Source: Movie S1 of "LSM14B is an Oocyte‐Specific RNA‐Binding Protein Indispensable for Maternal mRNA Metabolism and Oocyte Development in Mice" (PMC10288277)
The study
The authors catalogue RNA-binding proteins in fully-grown mouse oocytes, then study one of them, LSM14B, using mice that carry a knockout allele of Lsm14b. Among other tests, they compare meiotic maturation of wild-type and knockout oocytes in culture.

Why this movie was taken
It is the wild-type (normal) member of a pair; the other movie shows a knockout oocyte. A fully-grown oocyte was injected at the germinal vesicle stage with mRNAs encoding β5-tubulin-EGFP (microtubules, green) and H2B-mCherry (chromosomes, red); overlap of the two looks yellow. It was then matured in vitro and filmed live on a spinning-disk confocal microscope. Single panel, merged colours. The clock printed at lower right is in hours and reads 6h in the first usable frame and 25h in the last; its zero point is not stated, but is probably the start of in vitro maturation. Scale bar 10 µm according to the supplement (lower left, touching the image edge).

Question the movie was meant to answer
How do the microtubules and chromosomes of a normal oocyte behave during maturation in culture, and when does any change occur?

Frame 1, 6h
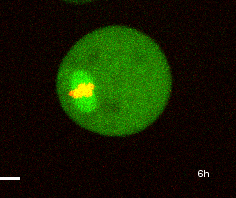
A fully grown mouse oocyte is partway through its first meiotic division, which must separate paired homologous chromosomes while giving up very little cytoplasm. Known from other work: it waits in prophase with an intact nucleus (the germinal vesicle) until CDK1–cyclin B activity rises and the nuclear envelope breaks down. Microtubules then build a spindle without centrioles, actin helps bring it to the cortex, and the APC/C triggers anaphase by destroying securin and cyclin B. A small polar body is expelled, CDK1 activity rebounds, and the egg arrests at metaphase II. Because transcription is largely silent, this programme depends on stored mRNAs and on RNA-binding proteins such as LSM14B; this wild-type cell sets the normal course for comparison with the knockout.

At 6h the germinal vesicle is already gone, and tubulin has assembled into a broad, barrel-like bipolar spindle, with unassembled tubulin probably giving the diffuse cytoplasmic signal. H2B marks condensed chromosomes gathered across its middle in a thick, uneven band, one end protruding beyond the dense microtubules, so late prometaphase to metaphase I is likely. The spindle already lies off-centre, its long axis roughly parallel to the nearest cortex. It may have formed there from an eccentric nucleus or begun migrating. No polar body is visible in this plane.

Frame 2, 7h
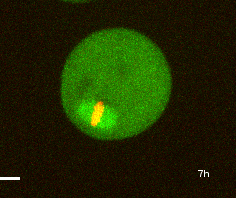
The oocyte has brought its chromosomes into a tight metaphase I plate. Within an hour, the thick, uneven H2B band has become a narrow bar across the spindle equator, with dense tubulin on both sides. Underneath, kinetochores are probably exchanging faulty microtubule attachments for ones in which homologues face opposite poles, while motors even out their positions; in mouse oocytes, Aurora B/C kinases help correct such errors. H2B cannot show whether every attachment is correct, and part of the narrowing could reflect a more edge-on view. The chromosomes remain one plate, so anaphase has not begun.

The spindle has swung round by about 45–50°, its position and axis turning together so that it still lies roughly parallel to the nearest cortex. A darker cytoplasmic patch has turned about as far, so the whole oocyte probably rolled. The spindle has also come closer to the cortex, its centre now about 0.32 of the oocyte's radius below the surface instead of 0.43. That fits the cortical approach expected from actin-driven migration, though a roll in depth could shorten the distance too.

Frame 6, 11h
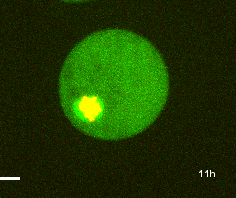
The oocyte probably still holds its chromosomes in metaphase I, but the spindle has turned until we look nearly along its axis. H2B passes from a narrow bar at 7h, through broader, oblique views at 8h and 9h, to a lobed rosette with a tubulin rim by 10h, about as wide as the bar was long. A plate seen face-on explains this better than chromosomes scattering. The chromosomes reaching past the dense tubulin at 9h are probably part of the tilted plate, though brief misalignment is possible.

Either the oocyte rolled or the spindle rotated inside it; actin-driven forces could do the latter. The spindle's in-plane distance from the cortex has hardly changed, so migration is not shown. Stronger signal at 11h may reflect this view, reporter accumulation or display scaling.

No polar body is visible, but homologues separating along our line of sight would overlap, so anaphase I cannot be excluded.

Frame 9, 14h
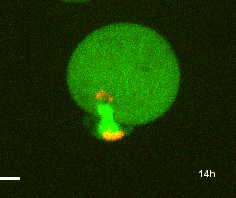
The oocyte has completed anaphase I and is now expelling its first polar body. The single H2B mass between two spindle poles at 12h and 13h makes the anaphase I left open at 11h unlikely; by 14h there are two well-separated sets. APC/C has therefore probably destroyed enough securin and cyclin B to free separase, which cuts arm cohesin and lets homologues part.

Tubulin now fills the midzone between the sets, and its waist near the oocyte margin fits an actomyosin ring squeezing these microtubules, although actin is not labelled. The outer set caps the spindle inside a small, dim bulge, while the inner set stays in the oocyte as a fainter arc, perhaps partly out of focus.

The spindle looked roughly parallel to the nearest cortex at 13h but now crosses it, so it swung round, or its tilt was hidden, within the hour. The tubulin bridge suggests abscission is unfinished.

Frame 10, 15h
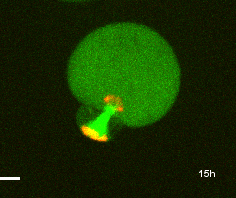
The oocyte is still in cytokinesis: an hour on, it and the first polar body remain joined by a dense tubulin bridge, so abscission has not finished. The two H2B sets are no farther apart than at 14h, so anaphase elongation has probably ended and constriction is now the main process. The midzone has changed from an hourglass to a cone, broad beneath the polar-body chromosomes and narrowest beside the oocyte's set. This fits a ring tightening close to the oocyte side, probably through RhoA-driven actomyosin, while the midzone microtubules are bundled and compacted. A changed tilt could exaggerate the taper.

The retained chromosomes now curve around the narrow bridge end, nearer the cortex, and look clearer, supporting the earlier focus explanation. Both sets still appear compact; in mouse oocytes, chromosomes stay condensed between the meiotic divisions. The bridge and polar body have swung together, so a roll of the whole oocyte is plausible. No new spindle is visible around the retained set.

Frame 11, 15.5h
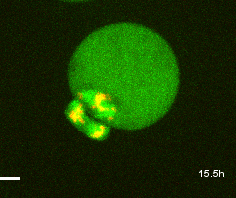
The oocyte has dismantled its anaphase bridge and entered meiosis II, rebuilding microtubules around the retained chromosomes with no nucleus visible in between. The dense midzone is gone and a dark cleft now separates oocyte from polar body, so constriction is essentially complete, though a thin midbody could persist outside this plane. Beneath the cortex facing the polar body, tubulin forms a broad, elongated array roughly parallel to the surface. H2B is a central irregular mass with small outlying clumps toward both ends, fitting prometaphase II, with sister pairs not yet aligned.

Known from other work, resynthesised cyclin B restores CDK1 activity, while Emi2 restrains APC/C; both depend on translation of stored mRNAs. That the switch fits within half an hour suggests spindle-assembly factors were already present.

The polar body also holds brighter tubulin and two H2B clusters, where its chromosomes formed one cap. It has probably assembled microtubules of its own, but whether its chromosomes are segregating or merely dispersed is unclear.

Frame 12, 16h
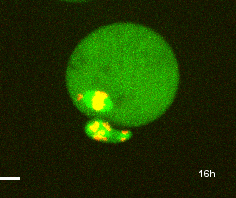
The oocyte is gathering its chromosomes on a compact meiosis II spindle. Within half an hour, the irregular H2B mass has become a thick band across the middle, and the clumps at the end deeper in the oocyte are gone, probably drawn into it. Tubulin has condensed from a loose, elongated array into a shorter barrel, probably as motors and crosslinkers focus the microtubules, though tilt could shorten it. One H2B clump persists beyond the opposite pole, probably an uncongressed sister pair, so this is late prometaphase II. Dynein may hold it there until plus-end-directed motors such as CENP-E carry it inward.

The polar body has shifted along the oocyte surface while the spindle has kept nearly the same place, so a whole-oocyte roll cannot explain this; the two are now probably linked loosely, if at all. The polar body's H2B has split from two clusters into about five, without a plate, favouring dispersal over ordered segregation.

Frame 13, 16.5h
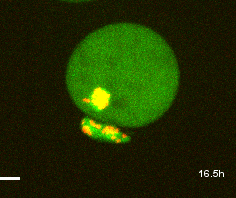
The oocyte still appears to be in late prometaphase II, with its spindle probably turned so that we look obliquely toward one end. The H2B band of 16h has become a broad, lobed mass, and the dense tubulin on either side has shrunk to a thin rim. This is much the change the metaphase I plate showed as it turned face-on. Loosening of the plate or spindle shortening could contribute, but the chromosomes remain one compact group with no separating sets. A darker cytoplasmic patch beside the spindle has barely moved, so the spindle may have rotated inside the oocyte, perhaps through cortical actin, rather than the oocyte rolling.

The outlying H2B clump now nearly touches the main mass. Plus-end-directed motors may be carrying it inward, but tilt would also shorten the gap, so congression is unproven.

The polar body has lengthened against the oocyte, its H2B scattered in patches along it among uneven tubulin, which further supports dispersal without an organised plate.

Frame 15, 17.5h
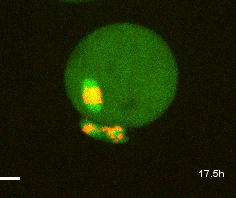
The oocyte has probably finished gathering its chromosomes on the meiosis II spindle, reaching or nearing metaphase II. Tubulin again caps both sides of the H2B mass, which supports the earlier reading of a tilted rather than shortened spindle. The outlying clump is gone by 17h, when a tongue of H2B still reaches toward the deeper pole; by 17.5h that too has joined a single block across the middle. Both fit late congression, though the clump could have left the plane. The block is thicker than the metaphase I plate, so it is either still tilted or incompletely aligned.

The spindle has slid about 13° around the oocyte, away from the polar body, and now lies slightly nearer the cortex and roughly parallel to it. The polar body stayed in place and the darker cytoplasmic patch moved the other way, so this was movement inside the oocyte, not a roll. In mouse eggs, Arp2/3-driven actin flow holds the meiosis II spindle beneath the cortex, and such flow could have carried it.

The polar body's H2B has regrouped into two clusters joined by a thin strand, so my earlier reading of progressive dispersal now looks too simple.

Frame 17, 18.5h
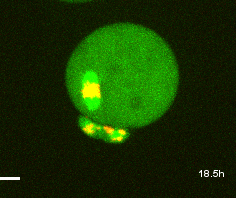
The oocyte is settling its chromosomes at the middle of the meiosis II spindle, probably approaching metaphase II. The spindle is about a tenth longer than at 17.5h, most of it gained by 18h, so it is probably lengthening through microtubule growth and sliding, or turning more side-on. The brighter tubulin at 18.5h is mostly display scaling, because the background outside the cell brightens in step; it does not show reporter accumulation.

The spindle has not settled in place. Between 18h and 18.5h its axis swung by about 12° away from parallel to the cortex and its centre slid slightly farther from the polar body, which did not turn with it.

A tongue of H2B reached toward the pole farther from the polar body at 18h and has largely merged with the central block by 18.5h. My 17.5h reading of it as absorbed was therefore premature: a sister pair may still have been shifting along the spindle, or tilt had hidden it. The block is only slightly thinner and shows no splitting, so anaphase II has not begun.

In the polar body, the strand has broken up and H2B clumps partly surround a tubulin patch, again without a plate.

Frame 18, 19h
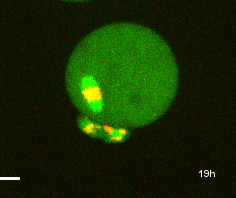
The oocyte is holding a bipolar meiosis II spindle near metaphase while that spindle rocks beneath the cortex. Its axis has turned by about 14° and its centre has moved slightly back toward the polar body, which undoes the swing seen between 18h and 18.5h and returns it to nearly its 18h position. It again lies close to parallel with the nearest cortex, at an almost unchanged distance from the oocyte margin. The polar body has barely moved and the darker cytoplasmic patch has not turned with the spindle, so the spindle probably rocked inside the oocyte, perhaps through cortical actin flow or uneven forces on its poles; neither is labelled here.

H2B remains one thick block across the middle, perhaps slightly narrower along the spindle, with no tongue reaching toward either pole. This fits nearly complete alignment and intact sister cohesion, though tilt could still hide imperfect alignment.

Cytoplasmic tubulin looks dimmer again but the spindle has kept nearly its length, so the longer spindle at 18.5h was not a brightness effect. The polar body's H2B clumps keep nearly the same arrangement, without a plate.

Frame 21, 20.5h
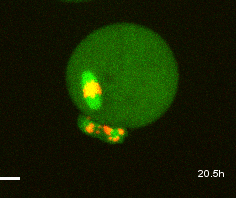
The oocyte is holding its bipolar meiosis II spindle without entering anaphase, as expected if it is settling into metaphase II arrest. H2B remains one central mass for another 1.5 hours. Known from other work, Mos–MAPK signalling supports Emi2, which keeps APC/C from destroying securin and cyclin B, so sister cohesion persists until fertilisation; arrest is inferred here, since none of these proteins is labelled.

The spindle keeps its place until 20h, then slides slightly along the cortex, away from the polar body, by 20.5h. The polar body barely moved, which favours movement inside the oocyte, perhaps in cortical actin flow. The step only brings it back to where it was at 18.5h, so it may be part of the same rocking.

The H2B mass thins a little along the spindle by 19.5–20h, then thickens again by 20.5h to about its 19h depth, so alignment is nearly complete but not steady. The spindle has not shortened, so tilt alone explains this poorly; small chromosome oscillations or a different focal slice are possible. The polar body's H2B clumps largely keep their arrangement. Its tubulin has dimmed slightly more than the oocyte's cytoplasm, too little to show microtubule loss there.

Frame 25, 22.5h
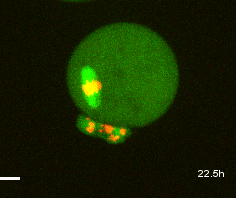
The oocyte is still holding a bipolar meiosis II spindle, and its chromosomes are again gathered more tightly at the middle. H2B thins along the spindle between 20.5h and 21.5h, then stays a narrower block through 22.5h with no separating sets. The thickening at 20.5h was therefore temporary, from small chromosome movements or a changed view. The spindle has lengthened only slightly; a more side-on view could explain both that and the thinner block, while opposing microtubule pulls on sister kinetochores could truly tighten the plate.

At 22.5h one lobe on the cytoplasmic side leans toward the pole farther from the polar body, so perfect alignment is not shown. Two more hours without anaphase strengthen the case for metaphase II arrest. The spindle has slid a further 5° or so around the oocyte, away from the polar body, mostly by 21.5h, at an almost constant depth beneath the cortex. Its anchoring therefore holds it near the surface but lets it drift along it.

The polar body's H2B clumps remain scattered in much the same pattern, with no sign of an ordered second division. Its brightest tubulin patches have weakened relative to the oocyte's cytoplasm while the spindle has not, so the polar body is probably starting to lose its microtubules.

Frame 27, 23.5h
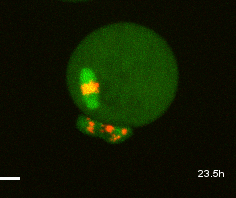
The oocyte is holding a steady metaphase II spindle with its chromosomes gathered as tightly as at 21.5–22.5h. The H2B lobe that leaned toward the pole farther from the polar body draws back by 23h. By 23.5h the block is a straighter band across the middle, with only a small corner still leaning that way, but it has not become thinner than in the previous hours. Balanced kinetochore pulling and chromosome-arm motors probably keep correcting such small offsets while microtubules turn over, though a slight change of view or the dimmer signal could also sharpen the band.

Tubulin looks dimmer throughout and the background darkens too, so most of this is imaging or display. The spindle keeps its length, its broad poles and its contrast against the cytoplasm, so it has not lost microtubules. The polar body is different: its brightest tubulin patches fade further relative to the cytoplasm, which fits its microtubules disassembling or spreading out. The spindle stays beneath the same cortex with no separating H2B sets, which extends the case for arrest. The polar body's H2B clumps remain scattered, with no plate.

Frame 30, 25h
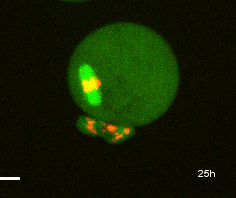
The oocyte ends the movie holding metaphase II, with one aligned H2B mass and no second anaphase. It has kept its chromosomes gathered on this spindle since about 17.5h, so CSF arrest (Emi2 restraining APC/C) is the best explanation, although nothing here tests whether it could resume on activation.

The arrested spindle is not static. It slid slightly along the cortex, away from the polar body, by 24h, then eased back a little and held its place. After 24.5h it swivelled by about 7°, from a few degrees on one side of parallel with the surface to a few degrees on the other. The polar body hardly moved, so the spindle probably moved inside the oocyte, perhaps under actin-driven flow. Its length is nearly unchanged as tubulin brightens again, supporting the imaging explanation for its dimming at 23.5h.

A small H2B lobe still juts past the dense tubulin on the cytoplasmic side, so the plate did not tighten further. In the polar body the chromosomes remain scattered and tubulin has fallen below the level of the oocyte's cytoplasm, so any microtubules it built are probably breaking down while the oocyte's spindle persists. This normal cell therefore entered anaphase I between 13h and 14h, rebuilt a spindle by 15.5h, and stopped there.

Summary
A mouse oocyte halves its chromosomes twice while keeping nearly all its cytoplasm, so it builds an off-centre spindle, discards one chromosome set in a small polar body and then waits for sperm. Known from other work, CDK1–cyclin B drives M phase, APC/C triggers anaphase, and Emi2 restrains APC/C at metaphase II (PMC11811201). Here the nucleus was already gone at 6h and chromosomes were gathering on a bipolar spindle. They formed a tight plate by 7h and remained one mass through 13h, although the spindle was seen nearly end-on around 10–11h. Anaphase I began between 13h and 14h. A tapering tubulin bridge still joined oocyte and polar body at 15h, then vanished by 15.5h as microtubules reassembled around the retained chromosomes, with no nucleus seen in between. Chromosomes gathered by about 17.5h, with small later displacements. The spindle stayed beneath the cortex until 25h, drifting and rocking along it and lengthening by roughly a quarter from 17.5h (a more side-on view could contribute), without anaphase II, so metaphase II arrest is likely.

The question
The movie answers this clearly for one normal oocyte from metaphase I onward, and partly for the whole of maturation. The bipolar spindle aligned its chromosomes (6–7h), separated them in anaphase I (13–14h), became a midzone bridge (14–15h) and was replaced by a meiosis II spindle (from 15.5h), which held its chromosomes from about 17.5h to 25h. Nuclear envelope breakdown and first spindle assembly precede 6h. Early hourly sampling and the unstated clock zero limit the timing. The gap between spindle centre and cortex narrowed from about 0.43 of the oocyte's radius at 6h to 0.25 at 13h, which fits migration, but rolling or tilting in depth could do the same. In the companion knockout movie, chromosomes separate only between 18.5h and 19.5h, and the retained set becomes a round, swelling nucleus from 21h instead of joining a second spindle. An independent study of Lsm14b-deficient oocytes reports the same nucleus formation after the first polar body, with impaired activation of maturation-promoting factor (PMC10425512). One cell of each kind cannot show how regular the delay is.

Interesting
1. The polar body's chromosomes became scattered clumps by 16.5h and remained so at 25h, without a plate. Its tubulin patches, about twice as bright as the oocyte's cytoplasm at 19h, faded to about 1.35 times by 25h while the oocyte's spindle kept its contrast. It may have built microtubules but failed to organise or keep a working spindle. The pattern is clear; the cause is a guess. Kinetochore staining, a CDK1 activity sensor and 3D imaging would test it.

2. The polar body probably inherited most of the bridge's tubulin. The bridge was narrowest beside the oocyte at 15h, and the polar body's previously dim interior was tubulin-rich by 15.5h. In the knockout movie, where the bridge persists, most of it likewise ends up on the polar-body side. This could provide material for the polar body's own microtubules. I am moderately sure; focus could contribute. Photoconverting bridge tubulin would show where it goes.

3. The meiosis II spindle slid about 30° around the oocyte, away from the polar body, between 16.5h and 25h. Nearly half of this came by 17.5h, and it rocked as it went while its depth below the cortex changed little from 17.5h. Cortical actin flow may move it while holding it near the surface. Movement inside the oocyte is fairly likely because the polar body hardly moved; the mechanism is uncertain. Labelling actin and inhibiting Arp2/3 would test it, with 3D tracking to exclude rolling.

